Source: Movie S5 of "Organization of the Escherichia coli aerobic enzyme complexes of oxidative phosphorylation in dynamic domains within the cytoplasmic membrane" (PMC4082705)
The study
The authors fuse fluorescent proteins to respiratory complexes and ATP-synthase, with the fusion genes placed in the E. coli chromosome so that protein is made at physiological levels, and examine where the complexes are in living cells and whether they move.

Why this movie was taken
It is one of four photobleaching (FRAP) recordings, each of a different labelled complex. The strain should be BW25113 egfp-nuoF, with eGFP on the NuoF subunit of complex I (NADH:ubiquinone oxidoreductase), grown in minimal medium at 30°C. A single channel shows eGFP fluorescence by TIRF microscopy, which images near the coverslip. Part of the cell is bleached with a short 405 nm laser pulse. The site and the frame of the pulse are not stated for this file, nor are frame interval and scale. Images were individually optimised for signal to noise, so brightness may not be comparable between frames.

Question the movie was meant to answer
How is complex I fluorescence distributed in the cell, and does it change over time after part of the cell is bleached?

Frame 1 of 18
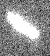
This is a single rod-shaped E. coli cell carrying eGFP on NuoF, the subunit of complex I that binds NADH. NuoF sits in the arm of the complex that projects into the cytoplasm, and the rest of the complex is anchored in the inner membrane. Complex I passes electrons from NADH to ubiquinone and pumps protons outward. The reduced quinone carries those electrons through the membrane to terminal oxidases, and ATP synthase uses the resulting proton gradient. Because quinone and protons link the enzymes, they need not be physically joined, so whether complex I spreads freely or is held in membrane patches is an open question. Bleaching one part of the cell tests this: mobile complexes would exchange with dark ones and refill the region, while confined ones would leave it dark.

The cell is probably still unbleached, since NuoF signal runs from pole to pole with no dark segment. The labelled complex is thus present along the whole length of the cell. The display is saturated inside the cell, however, so patches, a membrane rim or even a partial bleach could be hidden. This frame therefore shows where the signal extends, but not whether complex I is evenly spread or clustered.

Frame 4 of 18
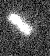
The laser pulse has bleached the eGFP on complex I at one pole, and the experiment proper starts here. An intense flash centred on that pole appeared at frame 3. In the next frame NuoF signal has nearly gone from roughly the last quarter of the cell, to at most about a sixth of that elsewhere, while the opposite pole still glows. The cell itself has almost certainly not shortened: the complexes there are probably still in the membrane with destroyed chromophores, so the dark pole marks molecules that can be followed. This supports the earlier reading that the first frame was unbleached.

The boundary between labelled and dark membrane is still fairly distinct, so bleached and unbleached complexes had not fully mixed by this frame. Without the frame interval, that does not yet separate slow diffusion from confinement. The remaining signal is also narrower. Background noise is as strong as before the pulse, so stray and imaging bleaching are likelier causes than rescaled contrast, but the saturated interior still hides any patches.

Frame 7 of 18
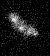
Complex I is refilling the bleached pole, so at least some of it is mobile within the membrane. NuoF signal there, barely above background at frame 4, rises to about half the level of the unbleached half in the very next frame. It shows no further gain at frame 6 and reaches about two thirds by frame 7, with a small bright spot near the tip. The signal rises above its local background while the rest of the cell fades, so contrast alone is unlikely to explain the return. Labelled complexes have probably diffused in from the unbleached membrane as dark ones moved out. GFP can also recover from a reversible dark state and mimic fast recovery (PMC4169462), which could contribute to the first step in particular.

With most saturation gone, complex I looks uneven: brighter patches lie toward the unbleached pole, near mid-cell and now in the refilled pole. Their pattern changes from frame to frame, which suggests clusters that move or exchange complexes rather than fixed ones. No single patch can be followed, and the finest texture is not reliable structure.

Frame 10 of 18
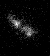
Complex I label in the bleached pole has drawn level with the unbleached half, and from there it keeps redistributing. The two are about equal at frames 8 and 9, so the earlier return was not a one-frame flicker, although the extreme tip is faint again at frame 10. Some of this parity comes from fading of the unbleached half, but it strengthens the case for mobile complexes.

The uneven pattern persists, but its places do not. At frame 8 NuoF fills the once-bleached half, which holds about 60% of the label, with a dim gap just on the unbleached side of mid-cell. At frame 9 it gathers in the inner part of the unbleached half and close to the bleached tip, and by frame 10 in two zones of similar strength either side of a dim middle. Lateral diffusion of complexes grouped in loose, short-lived clusters would explain this; in other work, E. coli cytochrome bd was also found in mobile membrane domains (PMC4276291). Blinking or a shifting focus could produce part of it, and the patches cannot be matched between frames. The unbleached tip is also dimmer than at frame 7, mostly in step with the whole cell, so imaging bleaching probably accounts for much of it.

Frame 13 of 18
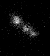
Complex I is still shifting between zones, with no steady trend toward either an even spread or a fixed pattern. At frame 11 the bleached half outshines the unbleached half, with about 60% of the label. By frame 13 the halves hold nearly equal amounts, but the unbleached half packs its share into one compact zone, the cell's strongest, while the bleached half has smaller patches near mid-cell and close to the tip. Labelled complexes therefore again reach almost to that tip, supporting mobility. Simple mixing would smooth the label within each half as well as between halves, so this regrouping probably reflects moving clusters, with focus adding to it. The shift between halves is larger than photon noise alone should give.

The dim gap at frame 13 was bridged by signal at frame 11, which argues against a lasting barrier such as a closed septum. The whole cell fades to less than half at frame 12 and brightens again at the next frame, so the complexes were not lost; focus or illumination is likelier. Such swings prevent measuring how complete recovery is.

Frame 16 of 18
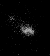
Most detectable complex I now lies in the once-bleached half, which holds about four fifths of the label, the most lopsided state so far. The change runs in steps: NuoF signal still peaks in the unbleached half at frame 14, peaks just on the bleached side of mid-cell at frame 15, and by frame 16 forms one broad zone from mid-cell into the bleached half. The unbleached half is left with scattered signal and a weak patch near its tip, and the extreme bleached tip, labelled at frame 15, is dim. Continuous signal across mid-cell at frames 14 and 15 further weakens the idea of a septum.

Independent diffusion of many complexes should spread them evenly rather than empty one half, and photon noise is too small to explain the imbalance. If imaging bleaching has left few labelled complexes, in a few mobile clusters, their chance positions could leave the membrane this lopsided. An unbleached cell of the same strain becomes just as uneven as it fades, so the bleaching pulse need not be the cause. The cell tilting in the thin TIRF field could also dim one half without any complexes moving, and faint signal is now cut to black, which exaggerates the emptiness. Swings at an unknown interval do not establish an oscillation.

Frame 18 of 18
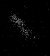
Complex I label returns to the unbleached half within one frame, so the lopsided pattern was a passing state. At frame 17 NuoF forms two zones of similar strength, one near the middle of each half of the cell, with a dark gap centred on mid-cell. By frame 18 weaker, patchy signal bridges that gap, with about two thirds of it in the unbleached half and little left toward the bleached tip.

A simple tilt should dim one end rather than the middle, so it cannot easily explain frame 17. Mobile clusters regrouping fit better. Photon noise alone is too small for swings between halves of this size, but with few fluorescent complexes left, blinking and chance positions would make the pattern increasingly uneven. The overall dimming probably reflects bleaching during imaging rather than loss of complexes, since an unbleached cell of the same strain fades in a similar way.

Across the movie, the bleached region regains label while complex I stays uneven and changeable, favouring mobile patches over fixed ones. The pole matches the unbleached half at frames 8 and 9, but later swings and fading leave the recovered fraction and diffusion rate unmeasured.

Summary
Complex I takes electrons from NADH and passes them to ubiquinone in the inner membrane, pumping protons that help power ATP synthase. Because quinone and protons can link the enzymes, complex I need not be held beside its partners.

At frame 1, NuoF-eGFP extends from pole to pole, although saturation hides its internal pattern. The pulse at frame 3 bleaches one pole, leaving roughly the last quarter of the cell nearly dark at frame 4. Label there returns to about half the level of the unbleached half at frame 5, about two thirds at frame 7 and parity at frames 8 and 9, most simply because labelled complexes moved in from unbleached membrane.

NuoF then stays uneven while its bright zones change place: two zones at frame 10, about four fifths of the label in the bleached half at frame 16, one zone in each half at frame 17, and patchy signal favouring the unbleached half at frame 18. Mobile, loosely grouped complexes would explain this. The swings between halves exceed photon noise, but they grow as the label fades, so the small number of fluorescent complexes left probably contributes. The real times are unknown.

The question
The movie answers partly. NuoF label is visibly patchy once saturation eases after frame 4, and its distribution changes after bleaching: the pole is nearly dark at frame 4, partly refilled at frame 5, level with the unbleached half at frames 8 and 9, and the zones rearrange through frames 10, 16, 17 and 18. This argues against all complex I being fixed in place and favours mobile patches. An unbleached cell of the same strain also shows changing patches, so they need not be an effect of the pulse.

The support is limited. Frame 1 cannot show whether patches existed before bleaching in this cell, and eGFP leaving a reversible dark state could add to the recovery, especially its first step. Focus or tilt could alter the later patterns, and faint signal is cut to black, which exaggerates dim gaps. With one fading cell and no known interval, neither the final recovered fraction nor the diffusion rate can be measured reliably.

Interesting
First, the bleached half holds 40 to 60% of the label from frame 4 to frame 14, then 66%, 83%, 55% and 36% over the last four frames. An unbleached cell of the same strain likewise becomes more lopsided as it dims, which suggests chance positions of the few complexes still fluorescent rather than a response to bleaching. Confidence is moderate; fixed cells imaged to the same dimness would separate movement from blinking.

Second, a dim zone at or near mid-cell at frames 8, 10, 13 and 17 is bridged in other frames, such as 11 and 15. It could be a chance gap between clusters or a site that complex I transiently avoids. Confidence is low; a membrane dye and labelled FtsZ would show whether it marks a division site.

Third, label lies close to the bleached tip at frames 7, 9 and 15 but is faint there at frames 10, 14, 16 and 18. Complexes may visit the pole without staying, or the curved pole may leave the TIRF field. Confidence is low; bleaching the opposite pole and normalising to a uniform membrane marker would separate these.

